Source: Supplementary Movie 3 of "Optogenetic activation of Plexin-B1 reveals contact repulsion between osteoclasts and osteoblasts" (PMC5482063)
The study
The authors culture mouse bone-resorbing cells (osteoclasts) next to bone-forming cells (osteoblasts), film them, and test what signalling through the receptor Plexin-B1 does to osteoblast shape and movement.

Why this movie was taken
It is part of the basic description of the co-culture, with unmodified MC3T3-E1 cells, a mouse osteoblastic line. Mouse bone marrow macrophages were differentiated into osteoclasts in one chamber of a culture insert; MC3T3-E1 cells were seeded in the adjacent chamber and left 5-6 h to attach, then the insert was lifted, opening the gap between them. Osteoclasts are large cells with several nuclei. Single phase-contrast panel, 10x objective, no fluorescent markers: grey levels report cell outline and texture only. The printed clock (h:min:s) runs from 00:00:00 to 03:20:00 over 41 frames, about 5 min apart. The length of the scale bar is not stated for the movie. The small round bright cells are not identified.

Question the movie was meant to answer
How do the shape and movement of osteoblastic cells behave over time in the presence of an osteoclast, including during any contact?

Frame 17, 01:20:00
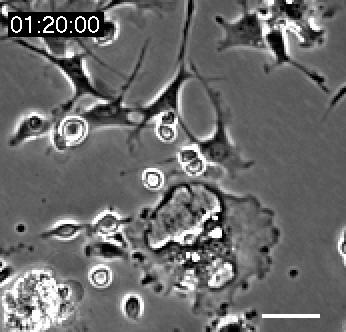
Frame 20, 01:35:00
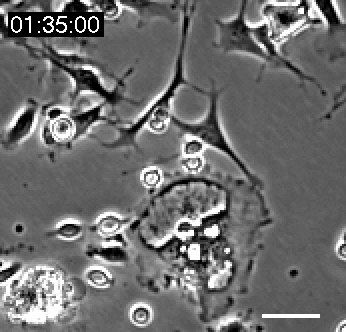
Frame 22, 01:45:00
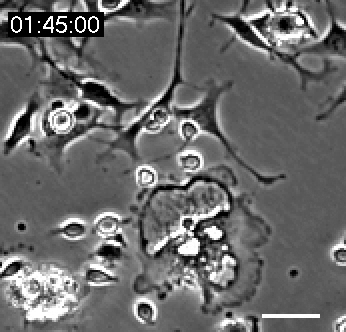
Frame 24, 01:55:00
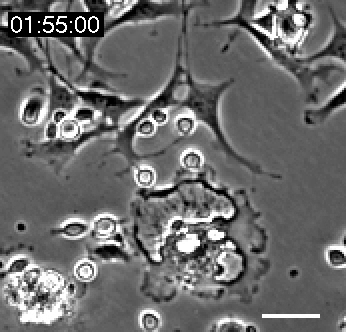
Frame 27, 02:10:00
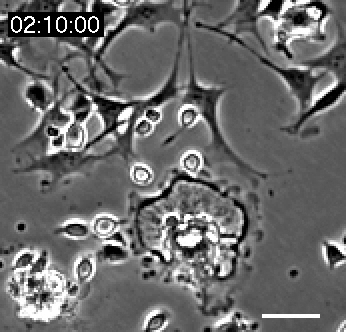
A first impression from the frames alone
The osteoclast edge withdraws from a nearly fixed osteoblast tip, so repulsion may act on the osteoclast. Seen: the osteoblast process reaches the osteoclast shoulder by 01:25 and its tip still overlaps it at 01:40. At 01:45 a gap opens, with the tip staying in roughly the same area through about 02:05 while the broad osteoclast lamella draws in. Separation is therefore not only osteoblast withdrawal. Known: Sema4D and ephrin systems are studied in osteoclast-osteoblast communication, and some can signal in both directions. Inference: contact may make the osteoclast retract. However, its margin also withdraws far from the contact and its compartment is expanding, so internal reorganisation is a strong alternative.

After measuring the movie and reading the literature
Bone-eating cell edge pulls back from bone-builder
In one filmed encounter between a bone-forming and a bone-resorbing cell, part of the gap that opens comes from the bone-resorbing cell's own restless edge pulling back, but that edge also pulls back by similar distances where nothing touches it, so the film does not show that the touch caused it.

First, what is missing: no osteoclast was filmed alone, and only one encounter in this movie could be measured, so cause cannot be decided.

Osteoclasts and osteoblasts keep apart in bone, and the paper explains this by osteoclasts repelling osteoblasts on contact. The first reader noticed that here the osteoclast also moves away. That holds for this one encounter. With negligible drift, the osteoblast front meets the osteoclast shoulder at 01:05-01:15. The shoulder drops back at 01:20, returns, is overlapped at 01:35-01:40, and withdraws about 15-18 px by 01:45 (traced by eye). In that step the osteoblast tip extends about 10 px and then stays within about 4 px for ten minutes, while its shaft shifts away about 7 px. The opening is shared, the osteoclast contributing more. The shoulder then rebounds, so "draws in through 02:05" is too simple, and the automatic profile sees only a narrow gap at 01:45.

The proposed cause is not shown. Untouched margin of the same cell makes three coordinated 10-20 px withdrawals at 01:05, 01:35 and 02:00, and sector medians retract at least 8 px in 6 of 72 sector-steps. Two in the eight-step contact window is not clearly more than expected (about 0.7; probability about 0.15, after the fact). Later the whole right lamella shrinks, while an internal ring expands from the first frames, as rings do in cultured osteoclasts without osteoblasts.

Some evidence goes the other way. Both large shoulder withdrawals lie at the touched site, one while its neighbour advanced. In S1, an osteoclast enclosed by osteoblasts withdraws and returns at least three times at 12 of 19 osteoblast-facing directions, but never by 12 px at 3 of 3 gap-facing ones. This is one cell, with dependent directions, and other osteoblast-facing arcs are steady. S2 shows only slow drift; S5, S6 and S7 show no clear withdrawal. So 1 of 5 other movies repeats it.

The paper shows the encounter in Fig. 1d and the S1 gap in Supplementary Fig. 1a, but plots only osteoblast behaviour, and the text I read never discusses the osteoclast edge. Its separation measure uses the osteoblast nucleus, so its conclusion survives. Contact effects on osteoclasts are already reported in vivo.

Judgement: a real, minor and probably intrinsic fluctuation (about 65%); contact-triggered retraction remains possible (about 18%). The useful caution is that such gaps have two moving sides.

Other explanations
1) Contact-triggered retraction of the osteoclast (reverse Sema4D, ephrin or other signalling), about 18%. For: 2 of 2 shoulder withdrawals at the contact site; S1 edge cycles at 12 of 19 osteoblast-facing and 0 of 3 gap-facing directions. Against: untouched sectors of S3 withdraw too; parts of S1 that face osteoblasts are steady; S2 keeps its edge during long contact; S5-S7 show no clear case. No molecular evidence.
2) Mechanical release when an adhering process pulls away, about 12%. For: shaft moves 7 px in the same step; spots like retraction fibres at f21-22; paper notes sustained contact. Against: no evident shaft pull at f16-17; 5-min sampling cannot order events.
3) Osteoblast withdrawal alone (the paper's emphasis), about 3%. The osteoblast lamella does collapse to a thin shaft (f17-22), but the tip extends at separation.
4) Drift, focus or halo artefact, about 2%. Drift excluded; halo makes the gap uncertain by several px but not a 15-18 px edge shift.

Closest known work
Nearest opened: PMC5775424 (selected passages): intravital imaging; osteoclasts touching osteoblasts are less resorptive and more motile, so contact affecting the osteoclast is already published; it differs in being in vivo, and the passages read do not mention edge retraction. PMC5482063 (source, opened): same encounter, reports the osteoblast's repulsion only. PMC3230604 (passages opened): sealing-zone rings of cultured osteoclasts expand at 1-3 um/min and are unstable on uniform coated glass without osteoblasts; supports intrinsic dynamics, lamella not compared. Not opened, abstracts only: PMC5550979, PMC6589087 (heterotypic Eph-ephrin repulsion), PMC6018527 (Sema4D review). Left as new: only the measured share of one gap that comes from the osteoclast edge, plus cycling in S1; a cause is not established.

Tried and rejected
A first automatic radial edge finder leaked into background and was discarded. The dynamic-programming trace follows the right margin with a roughly constant outward offset but jumps to osteoblast or ring in the contact sector, so it was used only for untouched angles; touched and untouched arcs were thus measured by different methods. The line profile confirms the f17 gap clearly but the f22 gap only weakly. In S1 an upper-left protrusion retracts about 60 px at f8-12, but it nearly reaches osteoblasts, so it is not a contact-free control; the S1 count starts after it, at f13, and excludes 150 and 165 deg as ambiguous. S1 ring tracing can jump to other dark structures at some angles, so its counts are approximate. S2 kymographs show only slow drift, also in untouched columns. S6 and S7 osteoclasts are too granular to outline, so lack of withdrawal there is qualitative.

